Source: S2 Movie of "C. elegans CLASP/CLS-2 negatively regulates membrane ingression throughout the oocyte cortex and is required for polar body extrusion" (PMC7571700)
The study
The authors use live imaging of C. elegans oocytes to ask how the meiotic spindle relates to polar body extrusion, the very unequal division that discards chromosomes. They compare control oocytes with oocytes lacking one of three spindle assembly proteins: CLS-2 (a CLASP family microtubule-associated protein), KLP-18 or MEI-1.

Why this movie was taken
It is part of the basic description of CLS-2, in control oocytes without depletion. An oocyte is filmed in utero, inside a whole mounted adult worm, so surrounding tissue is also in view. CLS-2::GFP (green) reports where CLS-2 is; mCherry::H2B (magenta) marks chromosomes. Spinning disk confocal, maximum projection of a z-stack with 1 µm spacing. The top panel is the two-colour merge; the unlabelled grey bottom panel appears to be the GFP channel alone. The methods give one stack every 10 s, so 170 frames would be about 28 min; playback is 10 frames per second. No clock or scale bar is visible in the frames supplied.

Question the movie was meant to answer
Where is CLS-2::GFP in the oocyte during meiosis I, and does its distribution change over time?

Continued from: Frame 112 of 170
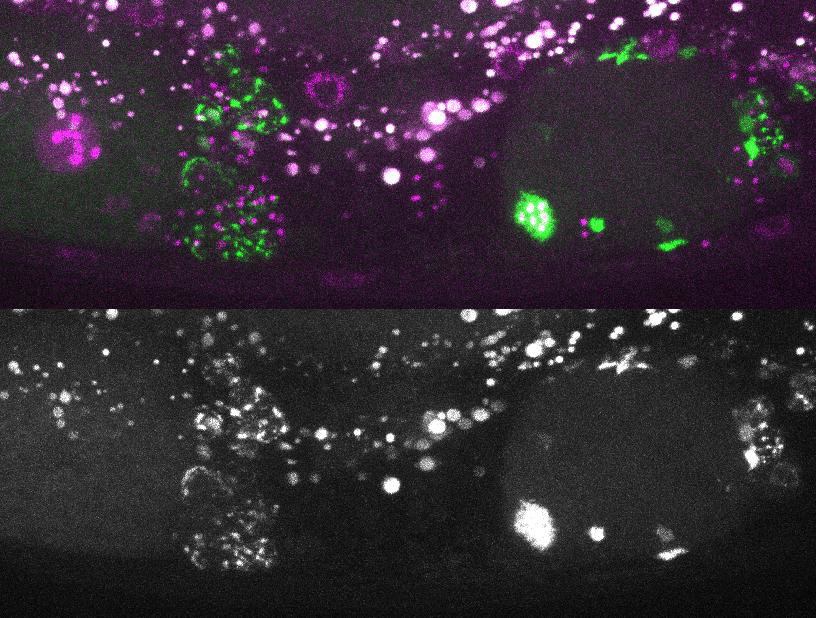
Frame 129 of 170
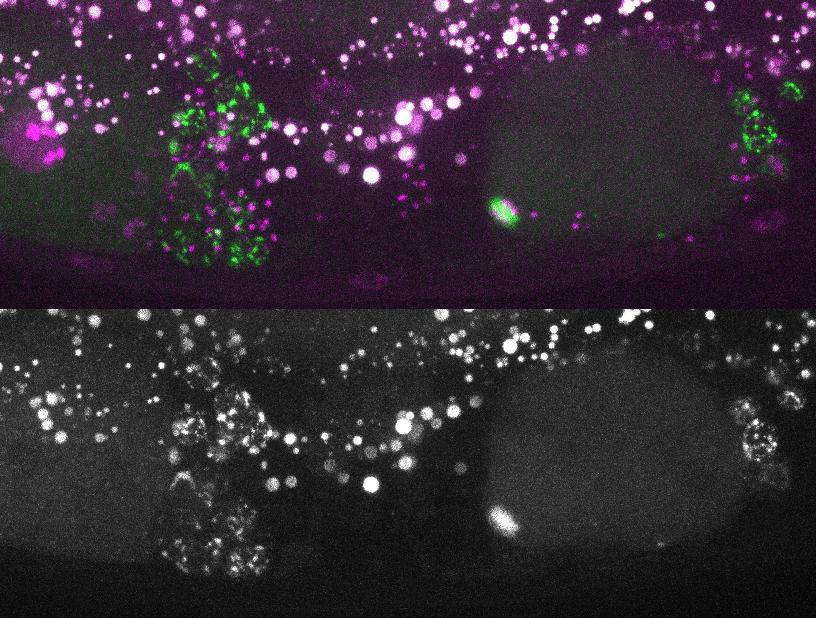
The meiosis I oocyte takes down its cortical CLS-2 assemblies as it apparently enters anaphase. The patches change little at first, then shrink and fade over the last 60–80 s until almost none remain. The H2B dots beside one patch stay in view as it vanishes, and the CLS-2-positive clumps among the neck sperm persist, so focal drift or bleaching alone cannot explain the loss. Those clumps are therefore probably not oocyte assemblies. The oocyte cytoplasm becomes slightly brighter, as if CLS-2 disperses into it. A cell-cycle switch, such as falling CDK activity, could trigger this.

At the spindle, a clear rosette of bivalents first supports the end-on view. The CLS-2 coats then lose contrast, and the mass dims and shrinks to a narrow ellipse within which CLS-2 overlaps H2B. This fits spindle shortening and CLS-2 moving off the bivalent surfaces, perhaps to between the homologs as in other *C. elegans* work. Turning of the spindle also contributes, probably; two separated chromosome sets are not yet resolved.

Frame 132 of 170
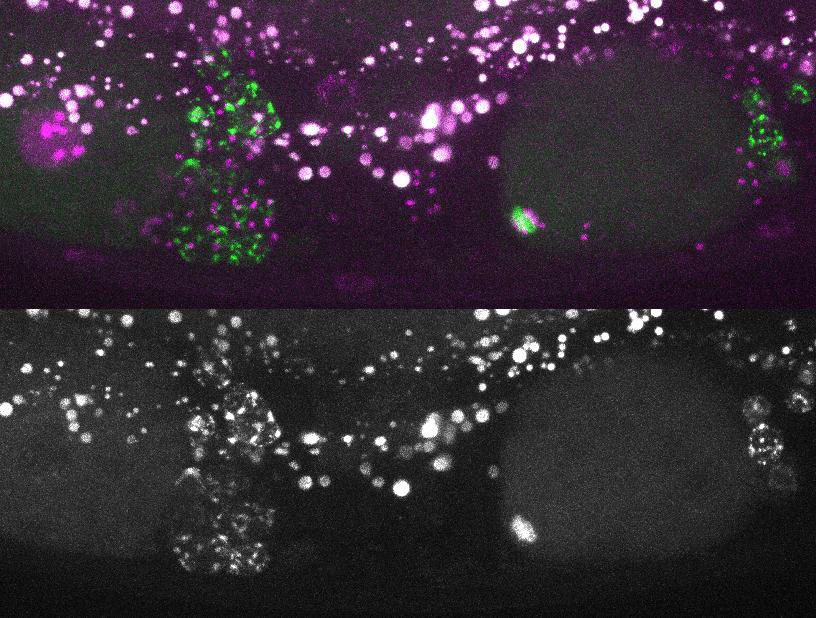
The meiosis I spindle appears to be starting anaphase, with CLS-2 redistributing relative to the chromosomes. At first CLS-2 and H2B overlap through most of the narrow ellipse. Over about 30 s they resolve into oblique bands along its long axis, with H2B-rich signal toward both the cortex-facing and cytoplasm-facing sides and CLS-2 partly between them. This fits homologs just beginning to part, with CLS-2 in the gap, where in other *C. elegans* work it supports the central spindle microtubules that push chromosomes apart. The bands lie roughly parallel to the nearby cortex, so one set would face outward, as polar body formation requires. The gap is still barely resolved, and the late tissue lurch could offset the two markers, although banding begins before it.

The last faint cortical CLS-2 speck disappears while nearby H2B dots remain, completing the earlier disassembly. The trailing oocyte still shows no CLS-2 enrichment at its bivalents.

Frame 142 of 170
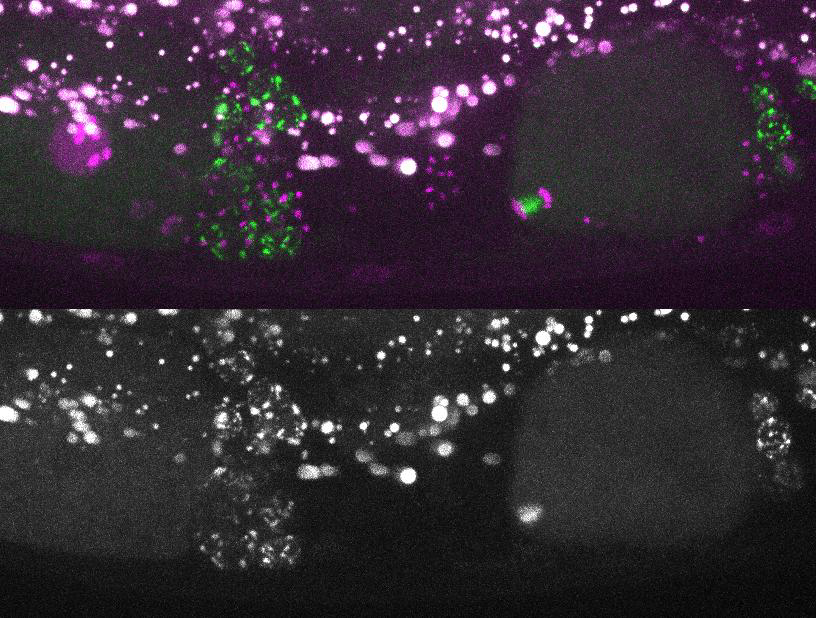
The meiosis I oocyte is now clearly in anaphase: its homologous chromosomes part into two sets, with CLS-2 filling the space between them. Over about 100 s the barely resolved bands become two distinct H2B masses, and the gap keeps widening to the end. One set lies against the rear cortex and the other faces the cytoplasm, as needed to discard one in a polar body, although neither a furrow nor a polar body is visible.

CLS-2 stays behind as the chromosomes leave, with little on their outer faces. Its mass, earlier elongated across the division axis, narrows and stretches along it as its peak dims. This fits CLS-2 on central spindle microtubules that lengthen or slide and probably push the sets apart, rather than poles pulling them; dimming could reflect thinning, CLS-2 loss or a depth change.

Cortical patches do not return, so their disassembly precedes visible separation and persists through it.

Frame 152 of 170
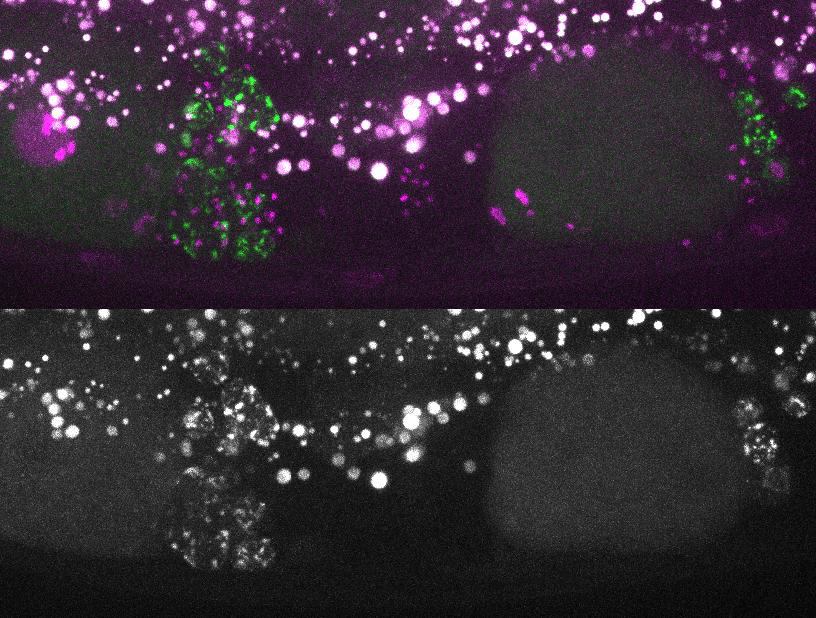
The meiosis I oocyte clears CLS-2 from between its segregating chromosomes as anaphase ends. The central CLS-2 mass stretches into a wedge, then dims steeply over about 50 s, and by the end it matches the cytoplasm. Both H2B sets and the dot near them stay sharp and the cytoplasm keeps its GFP, so focal drift or general bleaching cannot explain the loss. CLS-2 probably leaves the microtubules, or they disassemble; tubulin is unlabelled.

The gap widens slightly at first, then plateaus as CLS-2 fades, as expected if central spindle pushing is finished, though causality is unproven. The sets compact into parallel bars, the outer one against the rear cortex; no polar body is resolved.

The tissue drifts back toward the trailing oocyte, but the oocyte stays far ahead of the neck sperm, at the distance it reached before metaphase. It is therefore probably already in the uterus, where other *C. elegans* work places metaphase I and anaphase I [PMC11288632], although the exit itself was not resolved.

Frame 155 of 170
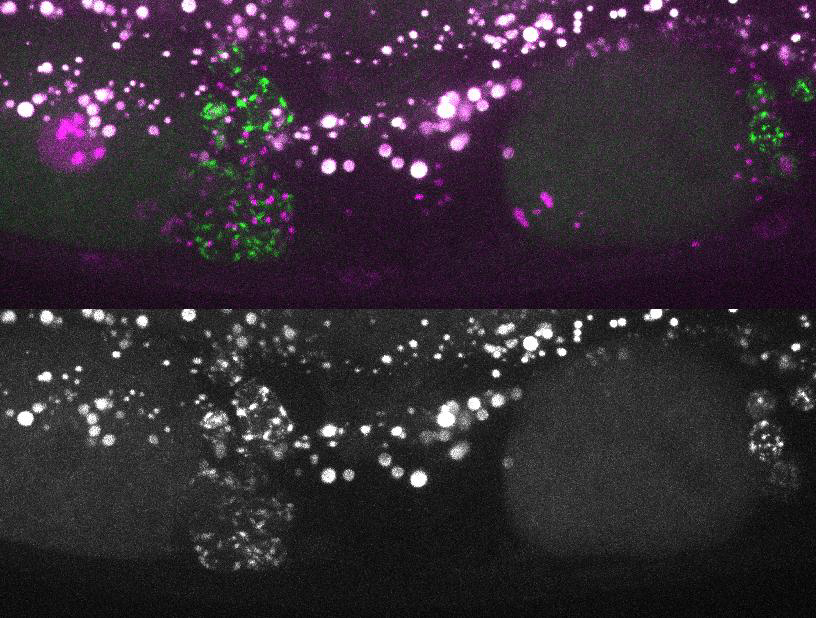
The meiosis I oocyte remains in late anaphase: its two homolog sets stay about the same distance apart, with no CLS-2 returning between them or at the cortex. Over these 30 s this supports central spindle pushing having ended rather than paused, though tubulin is unseen. Both sets remain compact bars, the outer one close to the rear cortex, and no polar body is resolved.

The main change is mechanical. Surrounding tissue jolts forward over the last 20 s, carrying the oocyte's rear, both homolog sets, the neck sperm and the trailing nucleus much further than the sperm at its front. This probably reflects body-wall or reproductive tract contraction. The small H2B dot beside the inner set lags and ends up partly between the sets, moving little, like the neighbouring dots. It is therefore probably an overlying sperm nucleus rather than a lagging chromosome. The trailing oocyte's bivalents still lack CLS-2 enrichment.

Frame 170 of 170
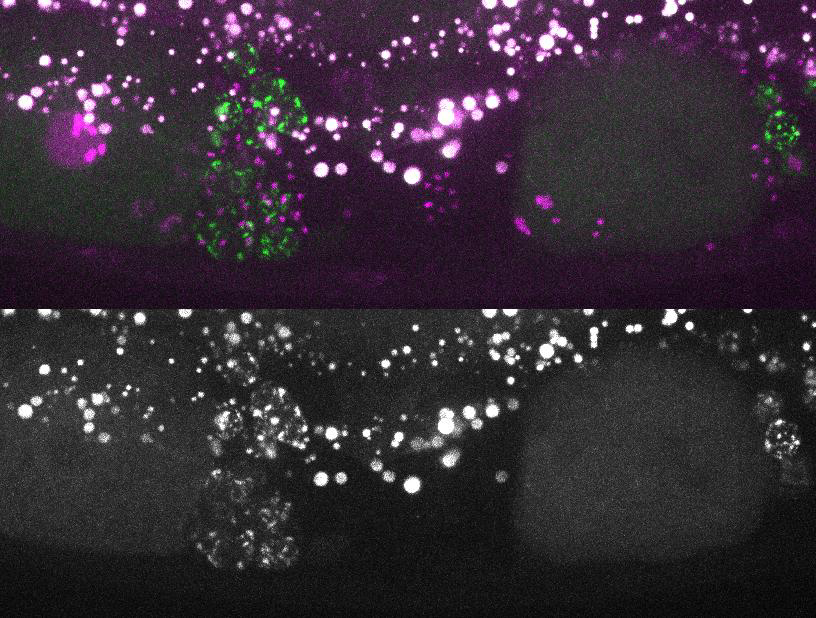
The meiosis I oocyte ends the movie with its homologs segregated and its CLS-2 dispersed. Over the last 150 s the two sets stay about equally far apart while the tissue sways back and forth, again fitting a finished push by the central spindle. No CLS-2 returns between the sets or at the cortex. The cytoplasm's even GFP signal instead rises slightly while the trailing oocyte's does not, so the protein is probably released rather than wholly destroyed.

The outer set remains a compact bar at the very edge of the GFP-filled cytoplasm, as expected for the set to be discarded, but no polar body is resolved. The inner set broadens briefly midway, returns to a bar, and broadens again in the last 20 s. Tilting or tissue motion therefore explains this at least as well as reorganization for meiosis II; no new CLS-2 coat or spindle is seen.

The trailing oocyte still holds bivalents in diffuse histone without CLS-2 enrichment. In this movie, chromosomal and cortical CLS-2 assemblies therefore appear only in the meiotically active oocyte and are dismantled by late anaphase I.

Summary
A *C. elegans* oocyte builds a spindle without centrosomes and segregates its homologs beside the cortex so one set can be discarded. CLS-2, which supports spindle microtubules in other work, cycles through several sites. Times assume 10 s per frame. Before ovulation, this oocyte has scattered CLS-2 patches; diffuse histone leaves its nucleus and CLS-2, at first weaker there than in the cytoplasm, equals it by about 2 min and is about 1.5 times higher by 3.5 min. It is ovulated at about 4–5 min, then moves onward until about 14 min, probably into the uterus, though its exit from the spermatheca was never resolved. By 7 min CLS-2 coats the bivalents; by 14–16 min it covers and fringes a metaphase-like array, while cortical patches merge and deform. The patches disappear at about 20–22 min, as the spindle becomes compact and CLS-2 begins to lie between the homologs. The homologs then separate, their spacing doubling between about 22 and 24 min, with CLS-2 filling the gap. This CLS-2 disperses by about 25 min, when separation has reached a plateau. The sets stay apart until 28 min; no polar body is resolved.

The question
CLS-2 is at the bivalents and spindle, in patches probably at or just beneath the cortex, and diffusely in the cytoplasm, and this distribution changes over time. Frames 1–22 show entry into the nuclear region; frames 43–112 show chromosomal and spindle enrichment together with patches; frames 112–132 show patch loss; frames 132–142 show CLS-2 between homologs; frames 152–170 show only cytoplasmic signal. The movie answers clearly for the presence and timing of these assemblies in one oocyte. It answers partly for exact location: patches seen edge-on follow the outline, but the projection and lack of a membrane marker leave the cortex inferred. Later work places such patches, which also contain KNL-1 and BUB-1, mostly just under the cortex [PMC10569601]. Kinetochores and microtubules are unlabelled here. The movie does not show what CLS-2 does at any site.

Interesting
1. Patches merge on contact into bars and clumps (frames 22–51), and one appears to join the spindle (frames 101–110). They could be mobile stores of CLS-2 or sticky kinetochore-protein assemblies; other work also saw them fuse and fragment [PMC10569601]. Merging is fairly certain; spindle uptake is uncertain because depths may overlap. Photoconvert one patch and follow it in 3D with labelled tubulin.

2. Patches vanish as CLS-2 leaves the bivalent surfaces, but CLS-2 between homologs lasts about 3 min longer. One cell-cycle switch might dismantle both kinetochore-like pools, while microtubules protect the central one. The order is clear; the cause is a guess. Block APC/C activity or inhibit CDK acutely, with co-labelled kinetochore proteins.

3. Rounded GFP-positive clusters stay among the sperm throughout, outlasting the oocyte's patches. They may be sperm-associated bodies, somatic material or autofluorescence. Their persistence is certain, their identity unknown. Image worms lacking GFP, and add sperm membrane and spermathecal markers.

